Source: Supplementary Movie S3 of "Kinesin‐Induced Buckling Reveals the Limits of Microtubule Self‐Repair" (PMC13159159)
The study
The authors use purified proteins, with no cells in this assay, to ask how mechanical deformation by motor proteins affects microtubules. Microtubules are grown from calf brain tubulin with stabilised ends. Their biotinylated seed, effectively the minus end, is anchored to a streptavidin-coated glass surface that also carries immobilised kinesin-1-GFP (truncated human KIF5B). ATP lets the motors push along the microtubule shaft, so that it buckles.

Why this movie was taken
It follows the shape of one microtubule in this buckling assay. Right: fluorescent microtubule (magenta), with clock and 2 µm scale bar. Upper left: computer trace of the same microtubule, x and y in µm, coloured on a blue-white-red scale from 0 to about 1.7 (bar unlabelled; presumably local curvature in µm⁻¹). Lower left: mean curvature (µm⁻¹) plotted against time (s). The clock runs from 0.0 to 62.6 s; playback is 20 frames per second. No label marks which end is anchored, and free tubulin is not mentioned for this movie.

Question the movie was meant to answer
How do the microtubule's shape, local curvature and mean curvature behave over time while motors act on it?

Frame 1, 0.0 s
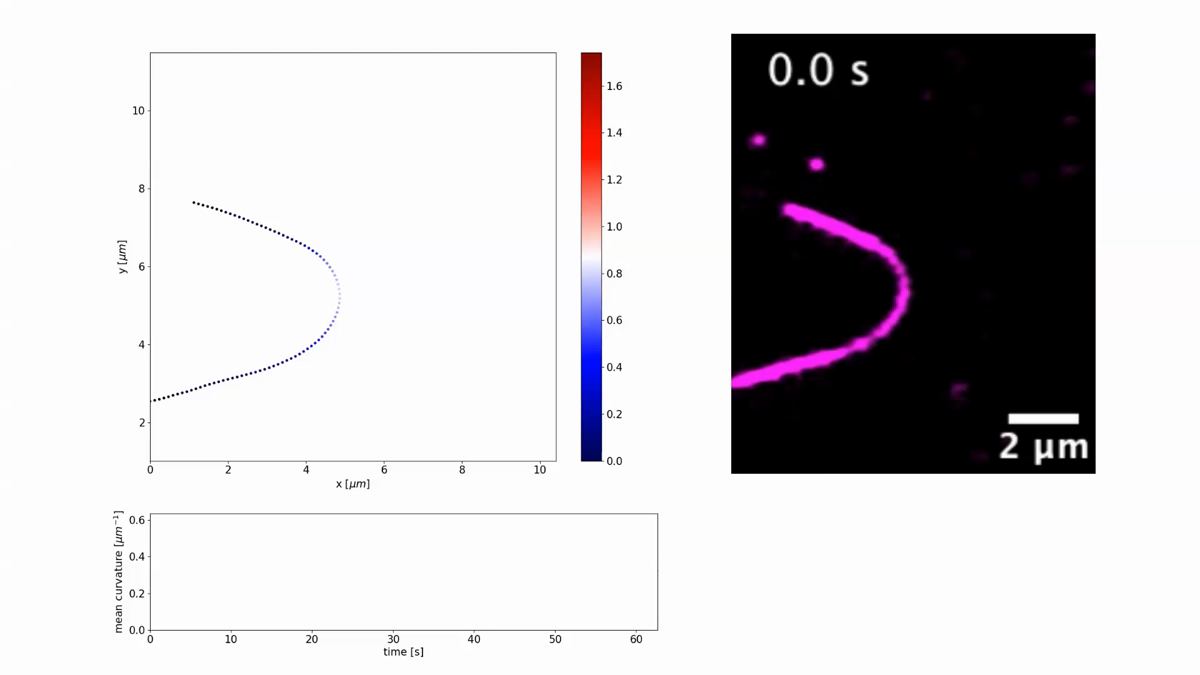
A single microtubule, a hollow tube of tubulin dimers, lies on glass coated with immobilised kinesin-1. Each motor hydrolyses ATP and steps toward the microtubule's plus end; because the motors are fixed, the filament is driven the other way, minus end leading. Here the minus-end seed is held by biotin and streptavidin, so motor force is expected to compress the shaft against its anchor until it buckles. The experiment asks how far this stiff polymer bends, where the bending concentrates, and whether it persists or relaxes.

The microtubule is already strongly bent, a hairpin with two nearly straight arms joined by one smooth curve. Local curvature is close to zero along the arms and reaches roughly 0.8 µm⁻¹ at the apex, a radius of little over 1 µm. Microtubules have persistence lengths of order millimetres in other work, so thermal motion alone is a poor explanation; motors pushing against a constraint probably made the bend. One arm reaches the edge of the view, so the filament may continue beyond it, and the anchored end cannot be identified. The shaft looks thinner and dimmer around the bend, perhaps from uneven labelling or height above the glass, so this is not evidence of damage. No mean curvature is plotted yet.

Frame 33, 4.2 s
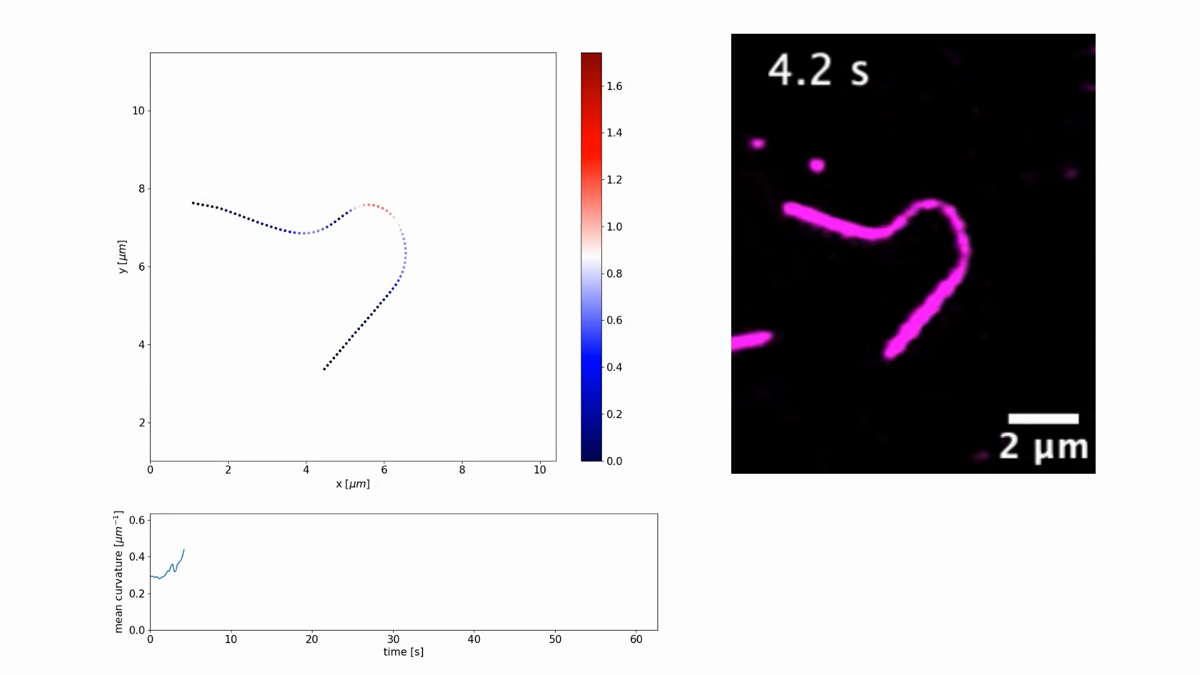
Kinesin is driving one arm of the microtubule lengthwise into the bend while the other stays put, so the shaft buckles further. After barely moving for the first 0.6 s, the lower free end advances more than 4 µm by 4.2 s and its arm swings round. The upper tip hardly shifts, so it is probably the anchored minus-end seed; immobilised kinesin would push the free plus end toward it, as seen. Total length stays near 10 µm, so the arm has not shortened by losing tubulin.

The hairpin becomes an S: a counter-bend forms in the anchored arm, while the main bend tightens to about 1.1 µm⁻¹. Mean curvature rises from 0.29 to 0.44 µm⁻¹, with a brief dip near 3 s. By this clock the tip moves at 1–2 µm/s, faster than kinesin gliding at about 0.87–0.97 µm/s in another assay (PMC3108588), so elastic release or sideways swinging may add to stepping. However, another movie of this same filament spaces the same images 1.5 times further apart, so absolute speeds are uncertain. The dimmer section stays on the same stretch of shaft, favouring uneven labelling, perhaps between brighter stabilised ends.

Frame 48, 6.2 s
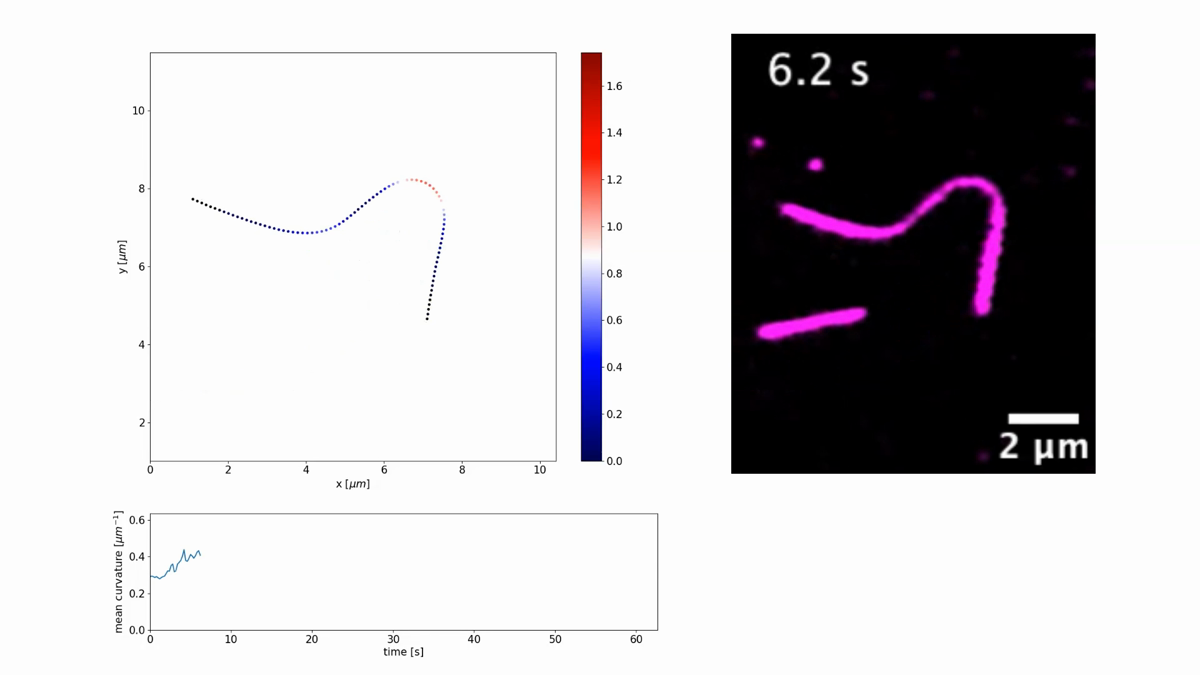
Kinesin keeps feeding the free arm into the main bend, but now the whole bend shifts about 1 µm outward instead of mainly tightening. Between 4.2 and 4.4 s the stretch between bend and counter-bend suddenly flattens and mean curvature falls from 0.44 to roughly 0.37 µm⁻¹; the elastic shaft probably sprang partly straight after a motor contact let go. Pushing then rebuilds the S-shape. Mean curvature recovers to about 0.43 µm⁻¹ near 6.0 s and ends near 0.40, while the main bend briefly sharpens to about 1.5 µm⁻¹ before easing back to 1.2. The first 3 µm beside the still tip barely moves, so surface attachments probably hold it as well as the seed.

A short separate microtubule gliding in gives a speed reference within the same recording: it averages about 1.4 µm/s, slowing after 5.6 s. The free tip is fed inward at a similar rate, so whatever the true clock, stepping could explain much of its motion. The last swing, after 5.8 s, is mostly sideways, suggesting the arm is only loosely held.

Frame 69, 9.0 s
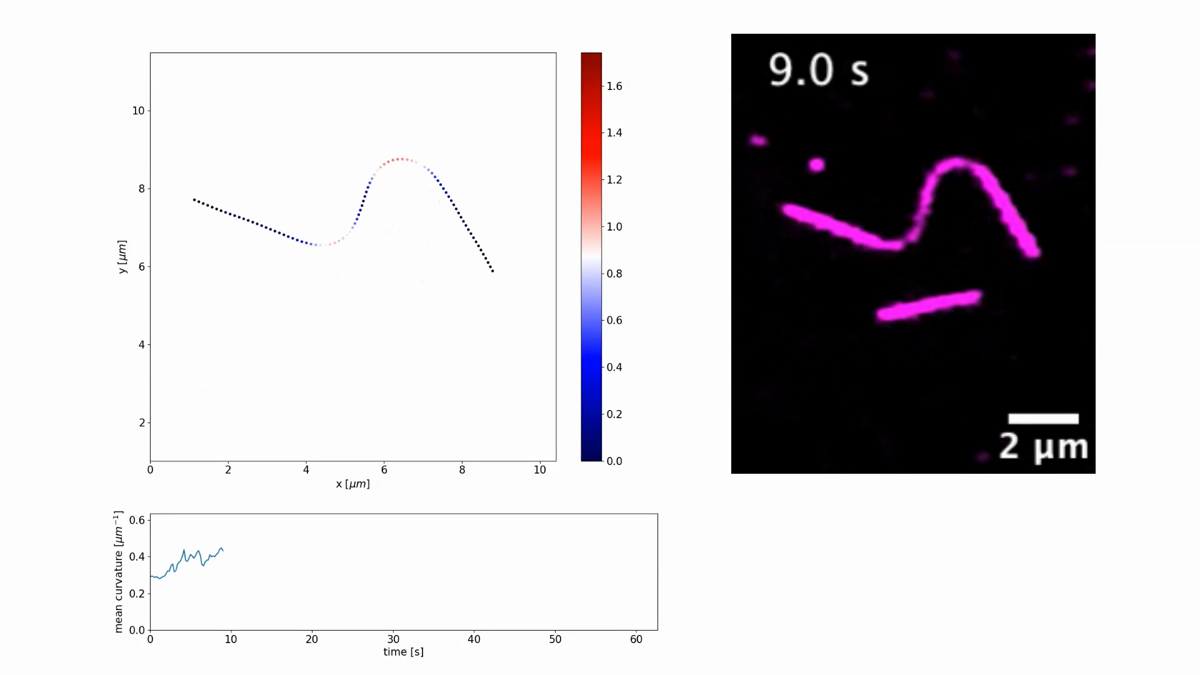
Elastic recoil briefly beats the motors, then kinesin rebuilds the buckle. Between 6.2 and 6.6 s the free tip slips backward about 0.7 µm, against the direction of pushing, and mean curvature drops from about 0.40 to 0.36 µm⁻¹. Several kinesins probably let go together, so the bent shaft could partly unbend, which strengthens the earlier spring-release idea.

The arm then re-advances at roughly 1 µm/s but nearly stalls between 7.6 and 8.4 s, moving only about 0.2 µm, while the separate microtubule keeps gliding at about 1.3 µm/s or more. Nearby motors are therefore working, and the stall probably reflects bending resistance or few motor contacts.

After 8.4 s the arm swings outward, too fast and too sideways for stepping alone. The counter-bend grows to about 0.9–1.0 µm⁻¹ where the immobile anchored stretch ends, apparently a hinge. The main bend ends near 1.1 µm⁻¹, so bending is now shared between two sites and mean curvature climbs to about 0.44 µm⁻¹.

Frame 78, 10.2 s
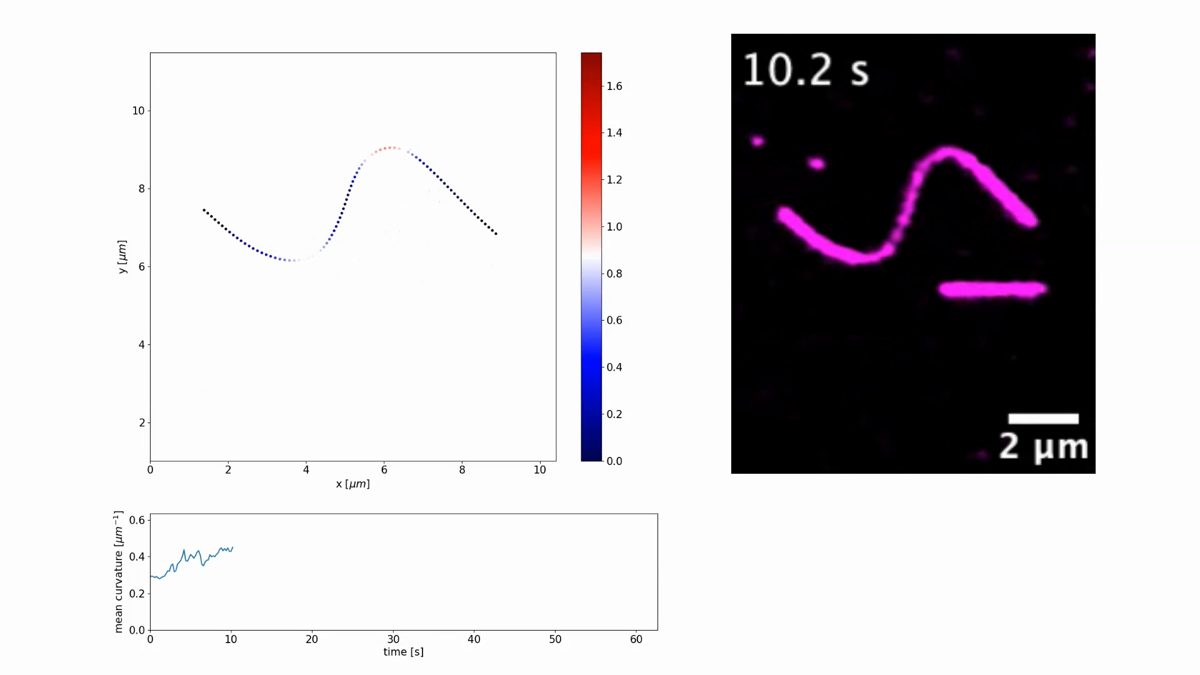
The hold on the anchored arm is giving way, and the buckle is spreading toward the anchor. The 3 µm stretch that had stayed straight now bows, and the counter-bend moves about 0.9 µm closer to the still end. That end shifts only about 0.3 µm, yet the shaft there turns by roughly 20°. This fits a short, pivoting seed attachment, with the rest of the stretch previously held by releasable contacts, probably kinesins that let go under load. The 9.0 s hinge was therefore a temporary edge of attachment.

Kinesin first feeds the free arm lengthwise by about 0.7 µm in 0.6 s. The arm then swings outward, and its tip nearly stops after 9.8 s, although the separate microtubule glides on at roughly 1.5 µm/s, so motor activity has not generally failed.

Mean curvature holds near 0.44–0.45 µm⁻¹ while the main bend eases slightly to about 1.0–1.1 µm⁻¹. The bending is thus redistributed over more shaft rather than relaxed.

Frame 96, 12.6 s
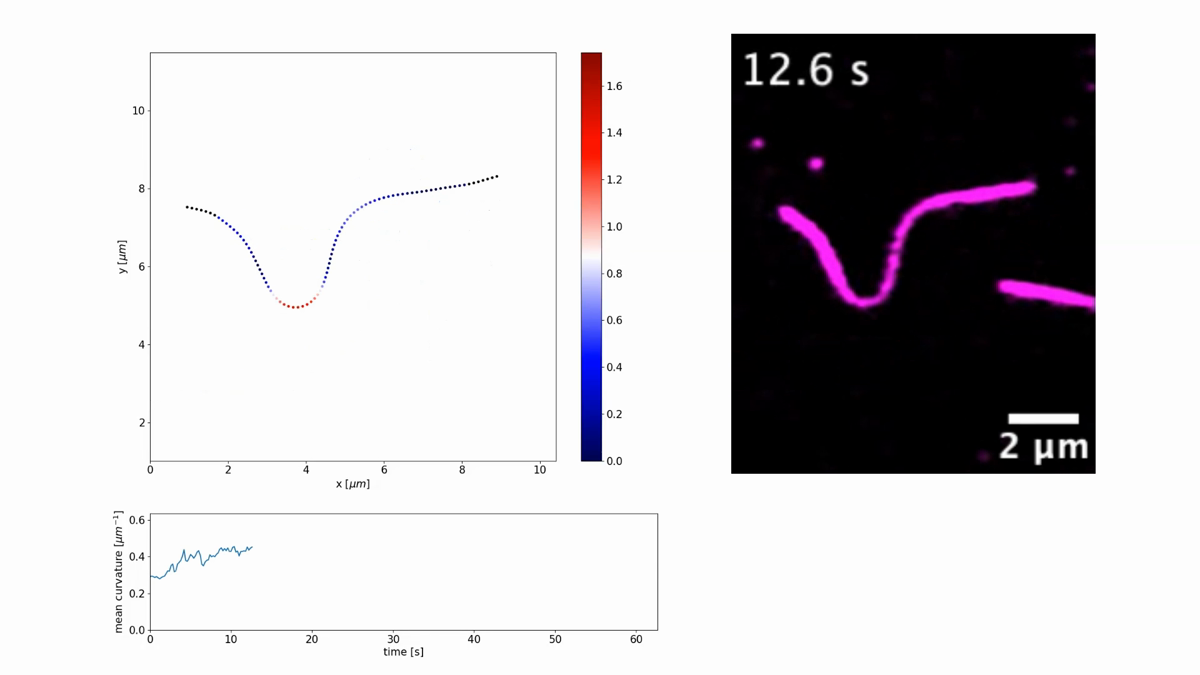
The microtubule shifts its bending from the outer bend to the counter-bend nearer the anchor, with little additional end-to-end compression. Until 11.4 s the free tip backs off about 0.5 µm and the original bend starts to open, probably because motors slip there. The counter-bend is then driven outward and sharpened at roughly 0.9 µm/s, a plausible kinesin stepping speed. Meanwhile the free arm swings by about 50°.

The old main bend stays 6–7 µm along the shaft but relaxes to roughly 0.6 µm⁻¹, while the counter-bend sharpens to about 1.6 µm⁻¹. The counter-bend also moves slightly away from the anchor, from about 3 to 4 µm along the shaft, so the first bend has not travelled back to become the second; one fades as the other grows. Mean curvature, after a small dip, is again about 0.45 µm⁻¹, and the ends remain about 7 µm apart. Bending at the first site was thus reversible over seconds.

Near the still end, the shaft keeps its direction for about 1 µm before curving down, so the attachment probably resists rotation; this weakens the 10.2 s pivot idea. The separate microtubule's rear nearly stalls after 11 s, so it no longer provides a clean speed reference.

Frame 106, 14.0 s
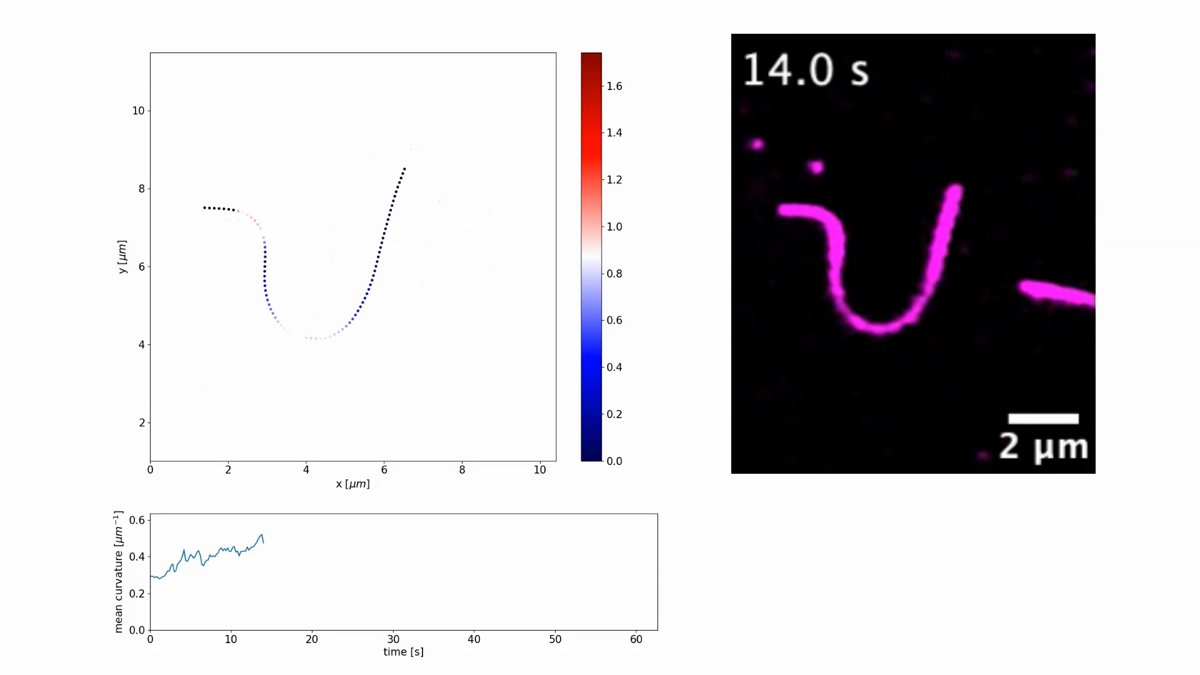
Kinesin compresses the buckle strongly until the shaft springs into a simpler shape. From 12.6 to 13.6 s the free arm is driven toward the anchored side at roughly 1.6 µm/s, close to the earlier gliding speed, so stepping could supply most of it. The added shaft deepens the counter-bend, which stays sharp at about 1.7 µm⁻¹, and the old main bend narrows into a corner.

By 14.0 s that corner has opened and the arm has swung upright by about 40°. The middle of the shaft moves outward by more than 1 µm in 0.4 s, too fast for stepping, so motors there probably let go. Mean curvature peaks near 0.52 µm⁻¹, then falls to about 0.49 µm⁻¹ as the counter-bend widens to around 0.8–0.9 µm⁻¹. The release is only partial: the ends are now 5 µm apart, instead of 7, and a bend of about 1.0 µm⁻¹ has formed beside the anchor.

The shaft at the still end has turned by roughly 15–30°, so the 12.6 s note overstated its resistance to rotation.

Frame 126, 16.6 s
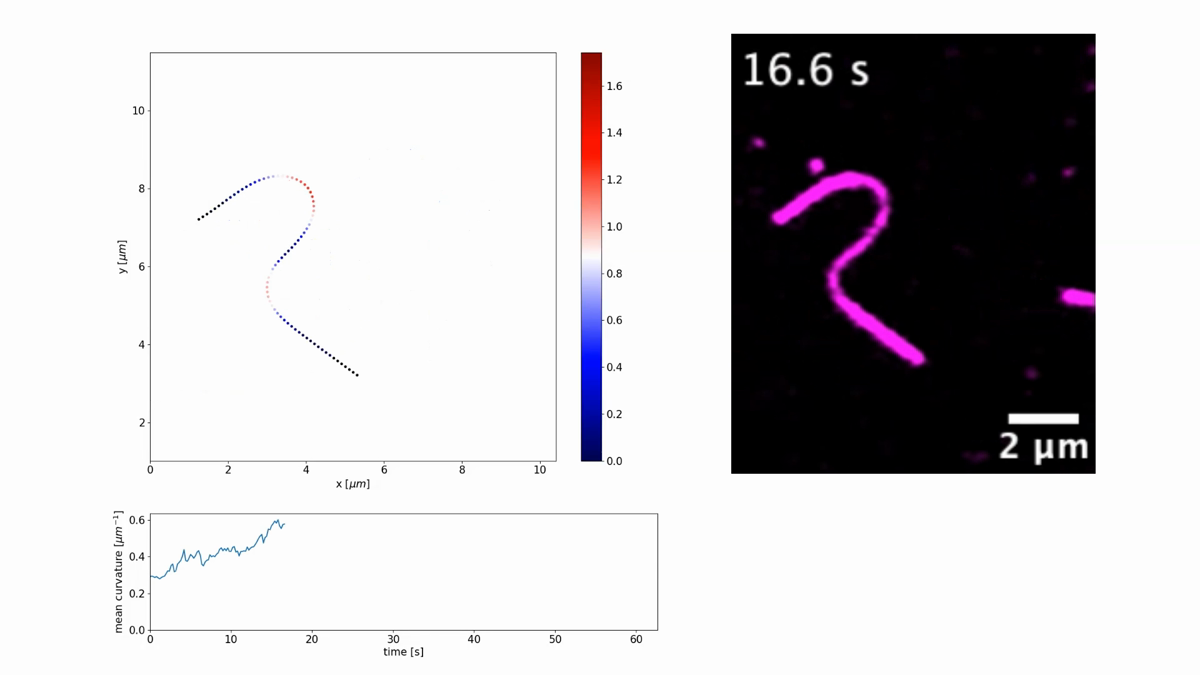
Kinesin now feeds shaft back through the S, so both bends travel along the microtubule toward its free end. The bend beside the anchor moves from about 1.5 to 3.3 µm along the shaft, and the free straight arm shortens. This averages about 0.7 µm/s, within stepping speed. The anchored stretch lifts and turns by about 40° while its end shifts only about 0.3 µm, reviving the 10.2 s idea of a pivoting seed.

Mean curvature climbs to about 0.60 µm⁻¹ near 15.8 s, the highest so far, although the ends do not come closer. Both bends are then sharp (roughly 1.2–1.5 µm⁻¹), so the bending is shared between them.

The free arm swings through about 110°, its tip reaching nearly 6 µm/s between 16.4 and 16.6 s, too fast for stepping. The outer bend eases to about 1.0 µm⁻¹ and mean curvature slips to about 0.55 µm⁻¹. Motors holding the arm probably let go, releasing only part of the stored bending.

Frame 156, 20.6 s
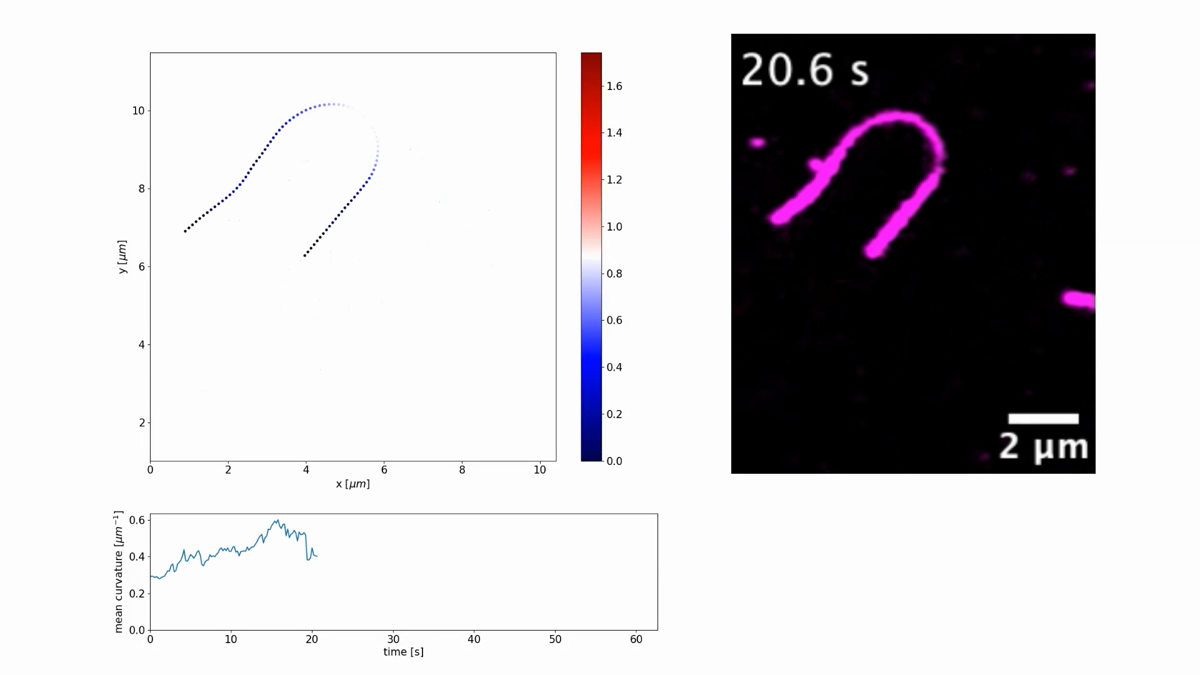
Kinesin keeps driving the free arm inward until the microtubule drops from a two-bend S into a single hairpin. The free arm first swings about 60° with its tip moving mostly sideways, then is fed lengthwise at roughly 1.1 µm/s from 18.0 to 19.2 s, consistent with stepping. Both bends keep moving toward the free end while the anchored tip stays nearly still.

Just after 19.2 s the bend nearer the free tip flattens almost at once, and mean curvature falls from about 0.53 to 0.38 µm⁻¹. Motors holding the S probably let go there, so the shaft sprang into a simpler, lower-energy shape. The remaining bend widens from about 1.6 to 0.8–0.9 µm⁻¹ and moves outward by more than 1 µm.

The ends are now about 3 µm apart rather than nearly 6, so curvature fell despite greater end-to-end compression: the number and sharpness of bends matter too. The flattened stretch keeps no obvious kink, which again suggests reversible bending.

